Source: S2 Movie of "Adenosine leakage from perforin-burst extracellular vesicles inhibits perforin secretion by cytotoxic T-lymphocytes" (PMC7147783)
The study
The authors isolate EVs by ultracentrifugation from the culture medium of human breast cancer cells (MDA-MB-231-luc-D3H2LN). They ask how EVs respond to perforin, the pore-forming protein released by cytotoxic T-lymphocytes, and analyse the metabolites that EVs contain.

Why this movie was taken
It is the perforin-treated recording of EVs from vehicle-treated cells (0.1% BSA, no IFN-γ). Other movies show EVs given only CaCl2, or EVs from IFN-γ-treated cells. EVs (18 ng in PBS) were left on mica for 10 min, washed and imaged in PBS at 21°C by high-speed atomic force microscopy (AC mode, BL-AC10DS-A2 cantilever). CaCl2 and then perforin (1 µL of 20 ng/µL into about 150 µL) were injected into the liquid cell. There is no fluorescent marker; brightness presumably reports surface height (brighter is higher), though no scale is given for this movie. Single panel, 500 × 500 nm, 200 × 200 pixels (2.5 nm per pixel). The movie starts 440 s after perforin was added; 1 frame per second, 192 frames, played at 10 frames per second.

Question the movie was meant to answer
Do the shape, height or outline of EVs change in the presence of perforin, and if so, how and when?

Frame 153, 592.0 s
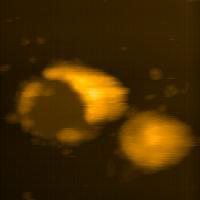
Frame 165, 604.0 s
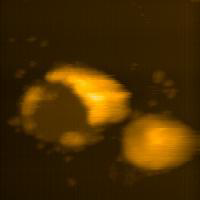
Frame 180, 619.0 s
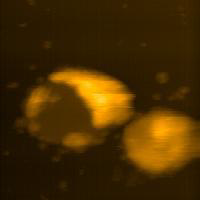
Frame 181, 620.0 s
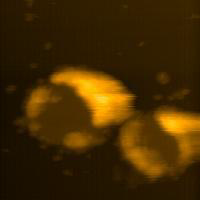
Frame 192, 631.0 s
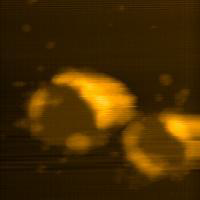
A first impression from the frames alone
The second EV slumps and widens for one frame before it opens, a different route from the first EV's edge notch. Frames: after three minutes as a steady dome, the vesicle at 619 s has a lower former summit, a high point shifted toward its upper rim and a wider base, but no opening. At 620 s it has a broad basin. The first EV showed a rim notch with the rest of its body still high. Inference: the second EV may have lost tension or internal support (sudden leak, loss of an internal scaffold, or one leaflet or compartment failing first) about 1 s before the roof opened. This would be a short-lived precursor state.

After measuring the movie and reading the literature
Vesicle shifts sideways just before it opens
In the one scan before the second vesicle opened (1 of 180 scans of it), its lower edge was unmoved while its upper half lay about 25 nanometres away from its usual place and its old summit had sunk, most simply the burst itself caught partway through the scan rather than a separate slumped state.

The deciding test, raw line data or faster imaging of this vesicle, cannot be run from the movie, and the event was counted once: 1 of 180 frames of 1 vesicle, in 0 of the 5 other movies opened. The second vesicle does change in the frame before it opens, but it does not slump. Through 179 earlier frames its highest point sits 26-31 rows above the lower edge and its apex shows no trend; at 619 s the distance is 40 rows and the apex is as tall as before. The old summit sinks by about a quarter. The lower edge stays put and only the upper edge moves outward, so the "wider base" is one-sided. The first vesicle, in the same scan, is unchanged, and the frame is not a blend of its neighbours.

Scan order matters. An image offset at frame 67 reached the upper rows in full while the bottom rows lagged, so each image is drawn from bottom to top. In frame 180 the lower flank, drawn first, is within noise; change appears near row 152, as the line nears the summit, and continues to the upper rim. Part of the upper dome matches the earlier dome moved by about 25 nm, on the side where the tall cap stands at 620 s.

The simplest account is that rupture began during this scan and was drawn as it happened, which is the first reader's own refuting condition. It is probable, not shown: the onset is spread over several rows, unlike the sharper drop in S5, and rows 138-150 fit no rigid shift. A short-lived local deformation already present is not excluded.

What survives is that no opening was drawn in frame 180, whereas frame 181 holds a basin that then hardly changes. The first vesicle's basin took about five frames to reach full size. One vesicle of each kind does not establish two routes. Tension loss, scaffold or leaflet failure and leak are untested. The tip may have contributed: the authors note that vesicles were destroyed depending on AFM settings.

The paper gives the burst time and measured the hole at 620 s; Fig 1, S2 Fig and S3 Fig do not show the 619 s shape. It reports pre-rupture shrinkage only in IFN-gamma vesicles, as S3 shows over minutes, though one vesicle's tracked height also fell in the CaCl2-only movie. One-sided rupture is a known kind of event for liposomes. This is a modest single-case addition.

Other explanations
(1) Separate precursor state lasting up to ~1.7 s, about 15%. For: no imaged opening; gradual onset over rows. Against: apex kept, lower edge fixed, nothing in 179 earlier frames.
(2) Tip contribution (compatible with the main account), perhaps 30-40%. For: change begins at row ~152 as the line nears the summit (row 143) and runs in the slow-scan direction; authors state EVs were destroyed depending on AFM setting. Against: this EV survived 179 earlier recorded scans. No force record, so untestable here.
(3) Feedback or force artefact, about 5%: first EV unchanged in the same scan; new geometry persists.
(4) Video blending, <2%.
Different route from EV1: the basin reaches full size in 1 frame in EV2 (0 to 984 low pixels) against about 5 frames in EV1 (103 to 1002). Seen in 1 EV of each kind; it does not establish two mechanisms.

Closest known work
Nearest: PMC7147783 (source, opened in passages): reports this burst and measures its hole at 620 s; describes shrinkage before bursting for IFN-gamma EVs only. Left as new: the shape of this vehicle EV one frame earlier.
PMC2680641 (opened, passages): liposomes on silica argued to rupture at the high-curvature edge and roll to one side; similar one-sided geometry, inferred from labelled QCM-D, no perforin, no single-vesicle intermediate.
PMC7396484 (opened, passages): AFM protocol; deep indentation may rupture vesicles (tip rival); no time-resolved rupture.
PMC6804747 (abstract opening only): AFM of perforin pores in cell membranes.
Six searches gave no title or opening describing this intermediate; they cover titles and abstracts only.

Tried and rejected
Gradual slump before 619 s: no apex trend over 179 frames. Global force or scale change. Frame blending. Whole-dome slump. Whether bursts always start as the scan line crosses an EV: onset rows of EV1 and S3 not sharp, no statistic claimed. Against my reading: onset in frame 180 is gradual over rows; rows 138-150 fit no rigid shift. Against a simple perforin reading of shrinkage: in CaCl2-only S1 the tracked apex of EV a fell from 208 to 151; display scale and tracking after frame 272 are uncertain. S1 frame 272 is a whole-image disturbance (mean 94.6 vs ~30). Heights stay in grey levels; only lateral distances are in nm.

